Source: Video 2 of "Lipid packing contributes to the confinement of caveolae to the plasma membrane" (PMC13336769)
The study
The authors study caveolae, small invaginations of the plasma membrane coated by caveolin and cavin proteins, and test how the small compound Dyngo-4a, developed as an inhibitor of the GTPase dynamin, acts on cells and on model membranes.

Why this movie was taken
It is the drug-treated member of a pair; Video 1 is the control treated with the solvent DMSO. The cell is a mouse dynamin triple knockout (TKO) fibroblast, given tamoxifen for 5 days to remove all three dynamins. It transiently expresses Cav1-GFP (caveolin1, shown in white), which marks caveolae as small spots. It was serum-starved for 1 h and treated with 30 µM Dyngo-4a for 30 min before imaging. TIRF microscopy shows only Cav1-GFP at or very near the basal plasma membrane, so a spot can move sideways or enter and leave the TIRF field. Single panel; one image every 3 s for 5 min, with a printed clock. Scale bar 10 µm.

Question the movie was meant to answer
In a cell without dynamin treated with Dyngo-4a, how do Cav1-GFP spots behave over 5 min, in sideways movement and in time spent at the basal membrane?

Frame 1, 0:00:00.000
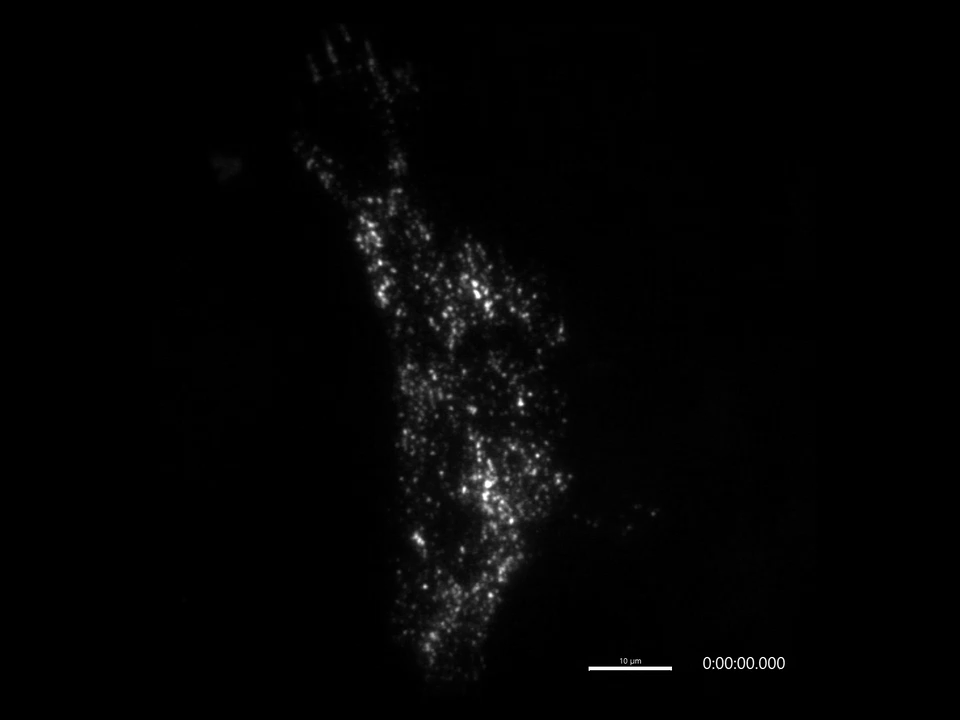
This fibroblast carries caveolae on its basal membrane, pits roughly 60-100 nm across in other work (PMC9700719), built from caveolin1 embedded in the inner leaflet, a cavin coat, and cholesterol-rich lipid. Most caveolae are known to stay attached to the surface for long periods, held partly by EHD2 at the neck, while a minority drift sideways or detach and return as vesicles. Dynamin has been proposed to cut the neck, although its role is disputed: fibroblasts lacking all three dynamins had normal caveolar numbers and shapes (PMC9700719). Because tamoxifen has removed the dynamins here, any effect of Dyngo-4a must come through something else, possibly the membrane itself or actin; that judgement needs the DMSO control.

After 30 min in the drug, the cell still holds many Cav1-GFP assemblies at its base, as discrete spots rather than a diffuse haze, so caveolin has not visibly dispersed. The spots are unevenly distributed: dense patches and short rows line the cell body and its thin extensions, between areas nearly free of signal, where caveolae are sparse or the membrane lifts out of the TIRF field. The rows probably follow underlying cytoskeleton or adhesions. The brightest spots probably hold several caveolae, clustered too closely to resolve. A single frame cannot show whether any spot is mobile or how long it stays.

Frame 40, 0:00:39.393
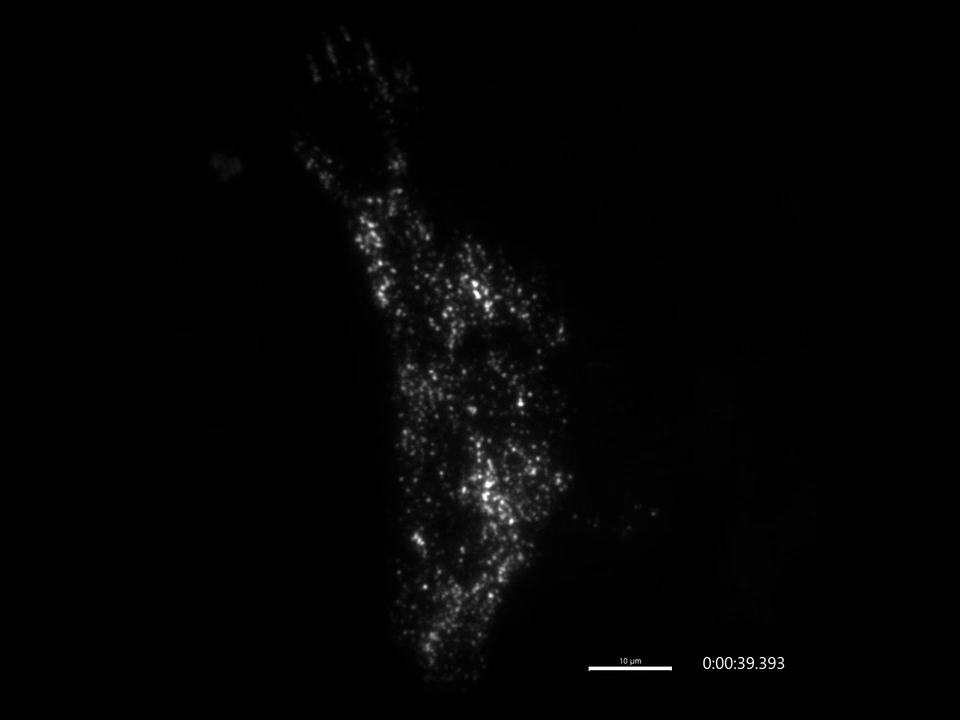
Most caveolin assemblies stay put at the basal membrane for these 39 s. The bright clusters, the rows in the thin extensions and many isolated single spots keep their positions and neighbours; about 95% of the starting sites are still occupied. An assembly diffusing freely, even at 0.01 µm²/s, would be expected to wander about a micrometre in that time, so these are probably confined, and most show no sign of leaving the TIRF field. Because isolated spots hold as well as clusters, crowding alone is unlikely to explain it.

The exception is the densely spotted lobe on one side of the lower cell body and the cell margin just below it. There a bright isolated assembly glides about 0.35 µm toward a neighbouring cluster during the first half minute and then halts, while dimmer spots shift or change in brightness. Its stop after a short run suggests movement within a small area. The loose ring of spots in the lobe is present from the start and keeps its shape.

With dynamin gone, blocked dynamin scission cannot account for the stability. The drug could be acting on the membrane or on caveolar anchoring, but attachment by EHD2 or actin could also hold caveolae without it.

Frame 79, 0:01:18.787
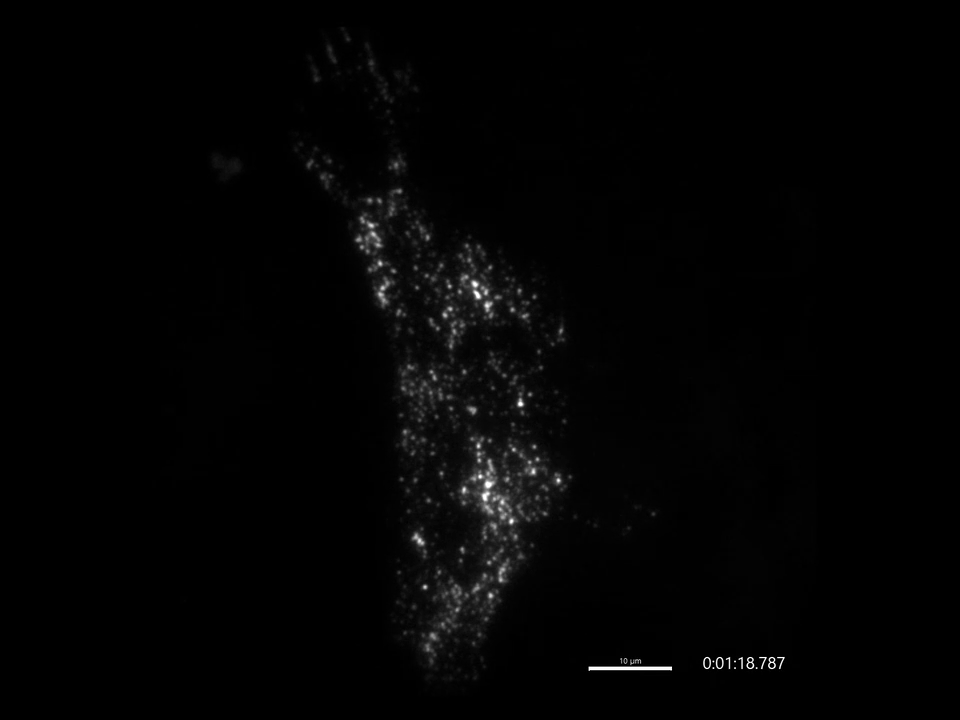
The caveolin assemblies are still held at the basal membrane twice as far into the recording. The clusters, the rows in the thin extensions and many isolated spots keep the same neighbours, and their offsets have not visibly grown with time, which favours confinement over slow free diffusion. The sparse areas have not filled either, so there is no obvious wave of new caveolae arriving from the interior or spreading in from the dense patches.

In the lobe of the lower cell body, dim assemblies still shift slightly and change in brightness, and at its outer edge neighbouring spots regroup. The bright cluster beside them stays fixed, so the whole lobe is not sliding; these are probably less tightly anchored caveolae jostling locally, although small changes in membrane height could contribute. The loose ring there persists, so it is a lasting arrangement rather than a passing one.

A few visits are brief. One Cav1-GFP spot appears just outside the lobe in a single image at about 0:54, and a faint site just below the upper cell body flares and fades again, each time within seconds. Mobile caveolin vesicles touching the basal membrane would look like this, so some traffic continues beside the fixed majority.

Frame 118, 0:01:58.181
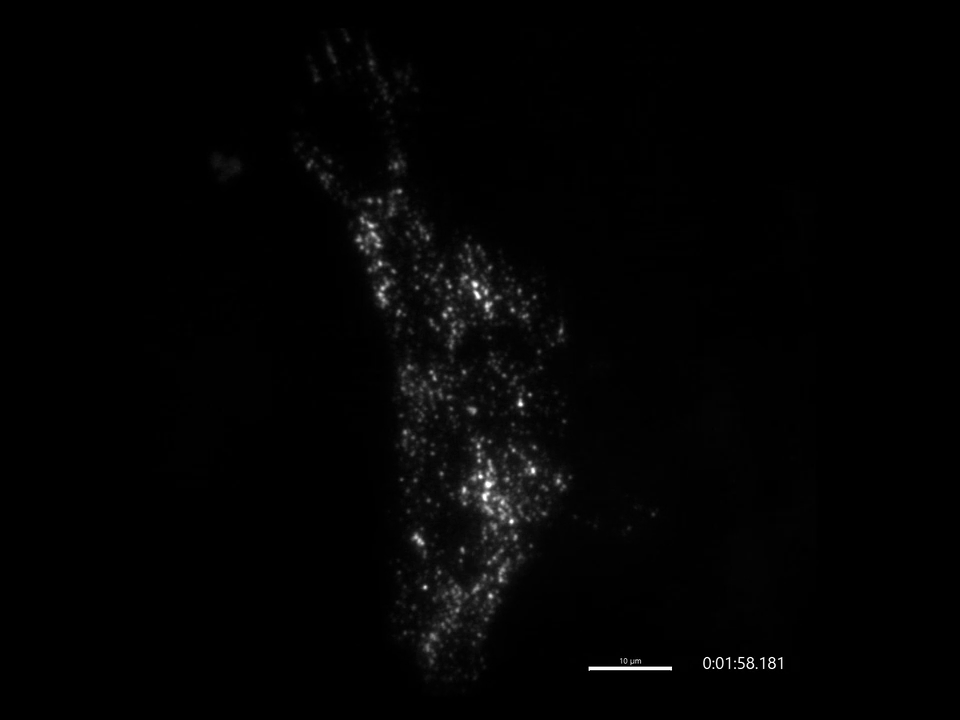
Most caveolin assemblies remain held at the basal membrane nearly two minutes into the recording. The bright isolated assemblies in mid-cell and near the lower end of the cell have stayed visible and moved no more than a few tenths of a micrometre; free diffusion at 0.01 µm²/s would by now typically have carried them about 2 µm. Lasting tethers or a very immobile surrounding membrane could both explain this, and position alone cannot separate them. The broader, softer-edged Cav1-GFP patch in mid-cell, perhaps grouped caveolae or a caveolin-bearing endosome, also stays without clear fusion, splitting or departure.

One clear loss occurs in the lower lobe. The bright isolated assembly that had earlier slid and halted fades where it stands from about 1:24 and is gone by about 1:50, while its isolated neighbour stays. Bleaching would dim both, so it probably left the TIRF field or came apart; the gradual fade fits slow inward movement, stepwise loss of clustered caveolae or disassembly better than one sudden scission. A cluster over a micrometre away brightens meanwhile, without a visible transfer.

Brief visitors also reach the lobe's outer margin, one for about 10 s from 1:21, and the site below the upper cell body now stays bright for most of the time from 1:39. Some caveolin therefore still reaches and leaves the surface here without dynamin.

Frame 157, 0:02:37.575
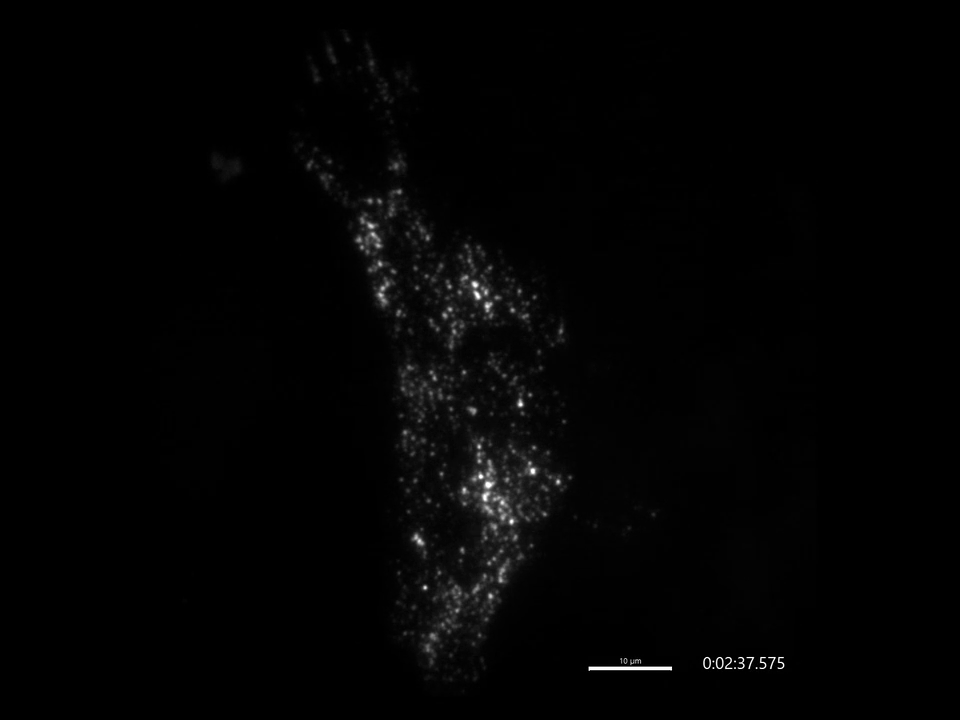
Most caveolin assemblies stay at the same sites on the basal membrane, so for many of them residence now exceeds two and a half minutes. The bright isolated assemblies and the clusters remain visible throughout this interval, which argues against repeated long departures and returns. The broader mid-cell Cav1-GFP patch also stays, without clear splitting or departure.

Change is still confined largely to the lower lobe. At its outer edge the brightest assembly and the outermost spot hold their places, while the faint pair nearer the lobe's lower side dims. A new spot appears beside this group as the interval ends; it was absent 3 s earlier, so it is probably a caveolin vesicle arriving rather than the group loosening. Along the upper side of the lobe, one spot at the head of a short row has faded away and one in the ring is weakening, both beyond the general dimming.

Below the upper cell body, the flickering site falls back to faint at about 2:07 and then flares again briefly, as a vesicle repeatedly approaching the membrane might.

This local activity shows that the drug has not frozen every assembly. Whether it has reduced movement elsewhere, perhaps by making the membrane less fluid, still depends on comparison with the DMSO-treated cell.

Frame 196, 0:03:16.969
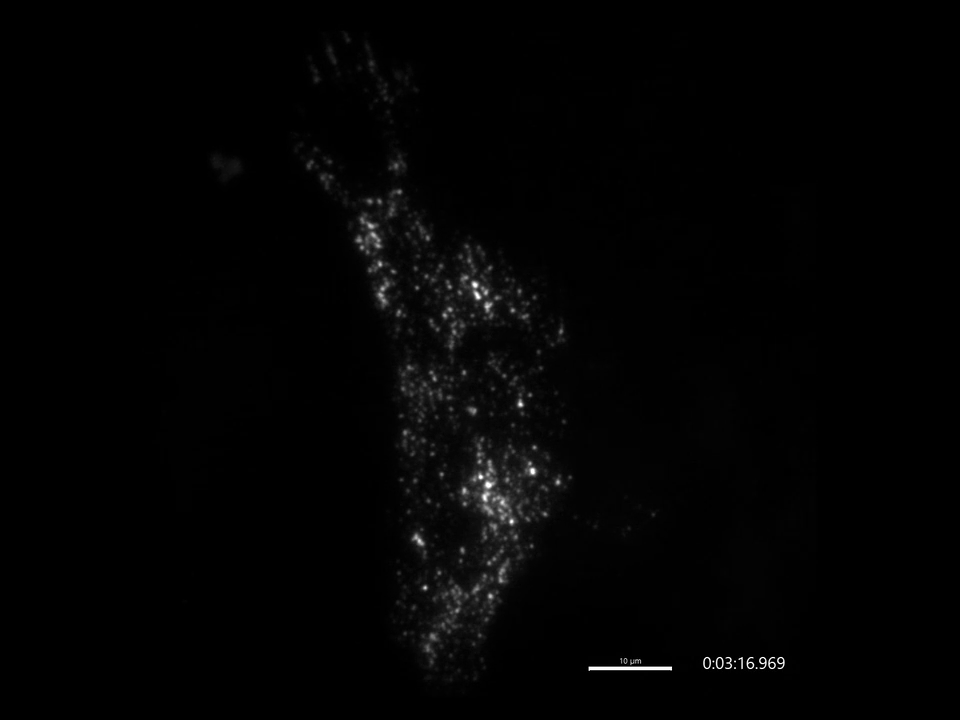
The caveolin assemblies remain held at the basal membrane, and little reorganises over this interval. Clusters, rows and many isolated spots keep their sites, extending the residence of the traceable ones beyond three minutes. The broader mid-cell Cav1-GFP patch also stays without clear splitting or departure.

At the margin of the lower lobe, the spot that had just appeared beside the edge group is gone within 3 s, and another is seen for one image about 1.6 µm away. This may be one vesicle skimming the membrane, too fast for the frame rate to follow. The edge group itself keeps its places, so fixed and fast-moving caveolin exist side by side here. The ring inside the lobe becomes fainter as its members dim, while the bright cluster next to it holds.

The Cav1-GFP signal is about a fifth dimmer overall than at the start while the spot pattern is preserved, so bleaching is a likelier cause than caveolae leaving the surface. Long residence here needs no dynamin, but these frames still cannot separate firm tethering from a drug-stiffened membrane.

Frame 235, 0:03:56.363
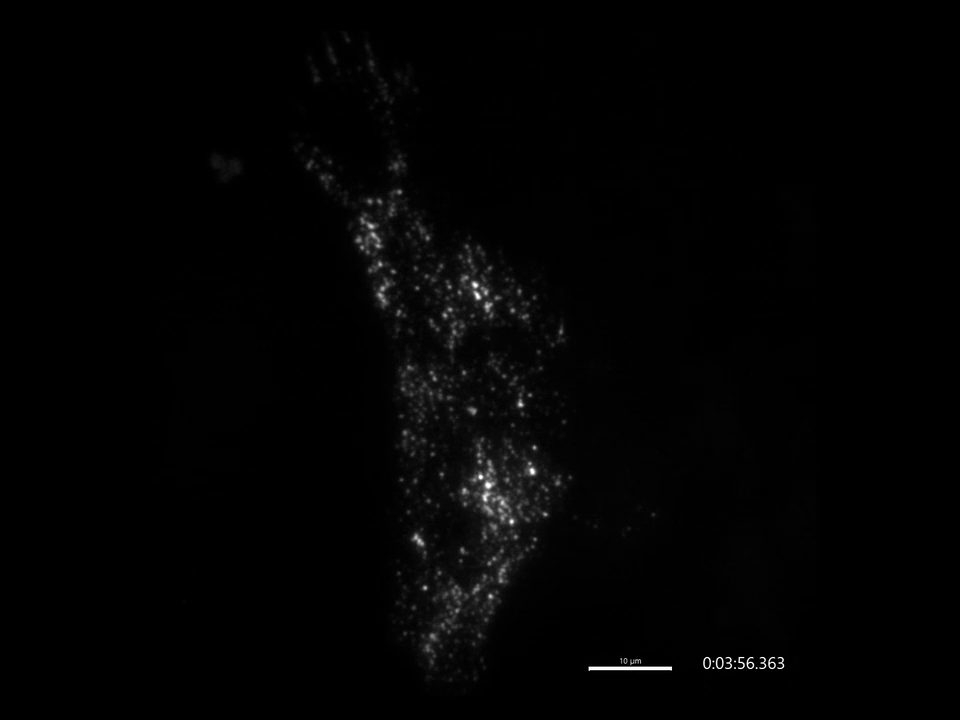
The caveolin assemblies stay held at the basal membrane, and residence of the traceable ones now approaches four minutes. The bright pair in the upper cell body, the isolated mid-cell assembly, the broader Cav1-GFP patch and the rows in the thin extensions all keep their sites and neighbours, with no clear departures or arrivals among them.

The notable loss is again at the outer edge of the lower lobe. The compact bright assembly there falls by about a third, mostly between 3:18 and 3:50, far more than the general slight fading, so bleaching alone is unlikely. The outermost spot beside it keeps its brightness, which argues against the whole margin lifting. Some caveolae in this unresolved group have probably left or come apart, although none can be followed leaving.

Just below the lobe, a bright Cav1-GFP spot arrives at the cell margin at about 3:28 and remains there, shifting by less than about a micrometre. An arrival and a loss a few micrometres apart show that caveolin is still exchanging at this side of the cell. It does not spread through the rest of the cell.

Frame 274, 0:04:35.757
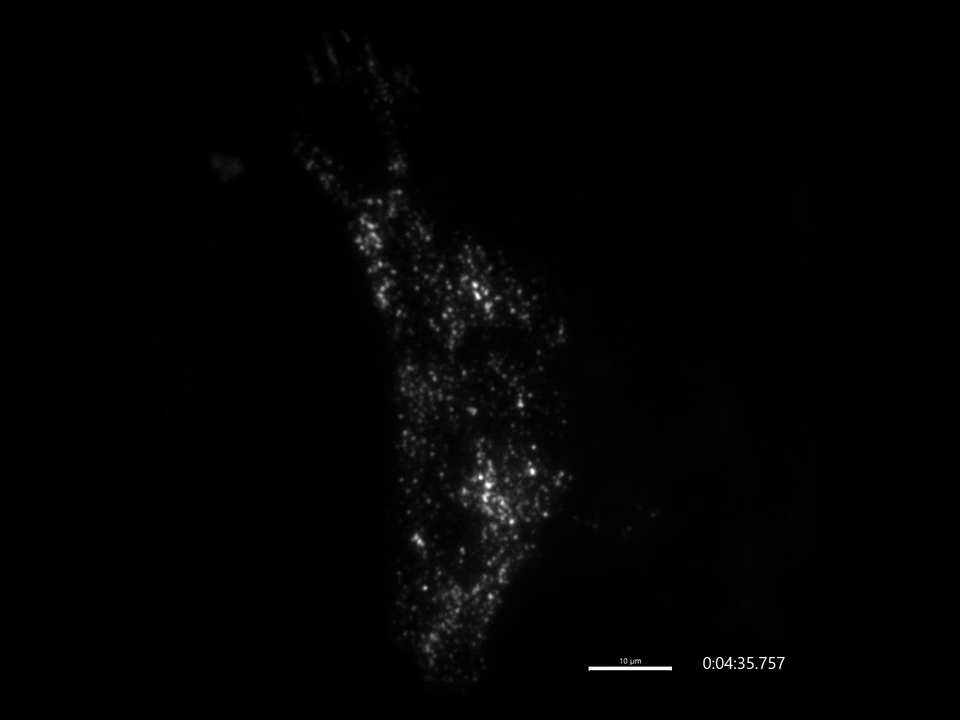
Most caveolin assemblies remain held at the basal membrane, with residence of the traceable ones now beyond four and a half minutes, most of the recording. The bright pair in the upper cell body, the isolated assemblies, the broader mid-cell patch and the rows in the thin extensions keep their places and neighbours, with no clear departure or arrival among them.

At the outer edge of the lower lobe, the weakened assembly stays dim rather than recovering. The group looks more distinct at the end of the interval because a separate bright spot has appeared beside it within the last few seconds. Similar spots came and went next to this group at about 4:00 and 4:15, each seen for no more than two images, so caveolin vesicles probably visit this margin repeatedly without staying. Just below the lobe, the spot that arrived at the cell margin earlier disappears between about 4:05 and 4:11, after a stay of some 40 s.

Caveolin at this margin therefore includes long residents, a visitor lasting tens of seconds, and visitors lasting only seconds. The longer stay may be a caveola that joined the surface and detached again, or a vesicle held near it. Dynamin is needed neither for the long residence nor for these exchanges.

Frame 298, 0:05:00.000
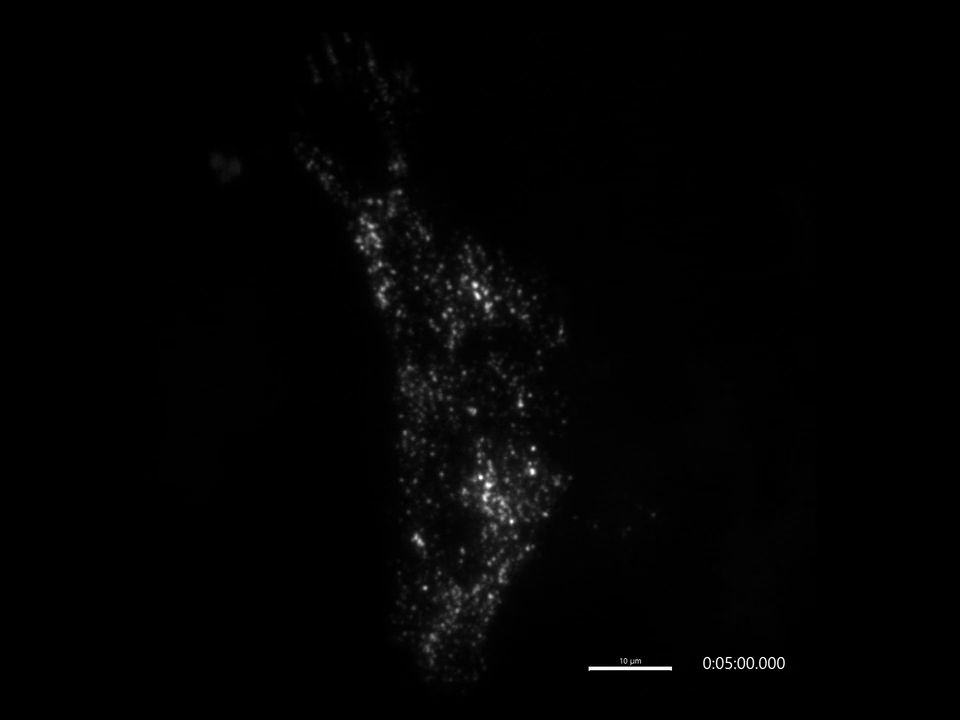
Most caveolin assemblies are still held at the basal membrane when the recording ends. The bright pair in the upper cell body, the isolated assemblies, the broader mid-cell patch and the rows in the thin extensions keep their sites. Outside the lower lobe and the margin below it, about 94% of the starting sites are still occupied; within that region, about 65% are.

The last changes are again there. The visitor at the lobe's outer edge is gone and the edge assembly continues its slow decline, now at about half its starting brightness, so part of it has probably left for good. In the final 10 s an isolated assembly further inside brightens in place, and a spot at the margin below the lobe brightens or arrives. Caveolae joining unresolved groups, or local membrane flexing, could explain these gains.

The DMSO-treated dynamin-free cell behaves very differently. Its spots wander and turn over across the whole base, and only about 16% of starting sites are occupied after 5 min, little above the 9% expected by chance, against 88% here. Dyngo-4a therefore probably immobilises caveolae and prolongs their stay without any dynamin. A stiffer membrane or altered actin could do this, and one cell of each kind cannot decide between them.

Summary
Caveolae are small membrane pits built from caveolin1, cavins and cholesterol-rich lipid. Other work shows that EHD2 at the neck helps hold them at the surface. In this dynamin-free, Dyngo-4a-treated fibroblast, Cav1-GFP assemblies stayed discrete, and most kept their sites and neighbours from 0:00 to 5:00. These include the bright pair in the upper cell body, the broader mid-cell patch, isolated spots and the rows in the thin extensions. Offsets did not grow with time, which suggests confinement. The sparse areas did not fill.

Activity centred on the lower lobe and the cell margin just below it. A bright isolated assembly slid about 0.35 µm in the first half minute, halted, and faded away in place by about 1:50. The ring, clear from the start, dimmed after about 2:00. The edge assembly lost about a third of its brightness from 3:18 to 3:56 and did not recover. Visitors came to this margin for seconds, and one for about 40 s from 3:28. Overall signal fell by about a quarter with its pattern preserved, as expected from bleaching.

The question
Most Cav1-GFP assemblies stayed at the basal membrane for essentially five minutes and moved no more than a few tenths of a micrometre. About 88% of starting sites were occupied at the end: 94% outside the lower lobe and its margin, 65% within. A minority there disappeared, arrived or made short visits.

In the DMSO-treated cell of Video 1, spots wandered and turned over across the whole base; about 16% of starting sites were occupied at the end, near the 9% expected by chance. The movie therefore answers the question clearly for this pair: with Dyngo-4a, sideways movement is nearly abolished and residence greatly prolonged. Dynamin inhibition cannot explain that in cells without dynamin. One cell of each kind gives no statistics, and neither movie shows the mechanism. A drug-stiffened membrane is one candidate; effects on actin, reported for Dyngo-4a in dynamin-free cells (PMC4396812), are another. Events shorter than the 3 s interval could be missed.

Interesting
1. Some assemblies in the lower lobe brightened against the general fading, including a cluster between 0:00 and 2:37 that stayed bright, and an isolated spot by 5:00. Caveolae may be clustering there, although the membrane moving closer to the glass could also brighten them. I am confident of the brightening, unsure of the cause. Two-colour TIRF with a membrane marker, followed by electron microscopy of the same cell, could separate these.

2. Mobility was concentrated in one lobe and the margin below it, while a bright cluster beside them held still. Anchoring, cortical actin or drug effect may differ locally. I am confident of the location, but one cell cannot show a rule. Imaging EHD2 and actin alongside Cav1, then perturbing each, would test this.

3. A faint site just below the upper cell body flared repeatedly from about 0:24 to 4:45, usually for seconds, and for most of the time between 1:39 and 2:04. This may be one caveolin vesicle repeatedly approaching the membrane, or a caveola detaching and re-fusing. I am confident of the flicker, unsure of the cause. Faster TIRF with a pH-sensitive surface tag would tell fusion from approach.

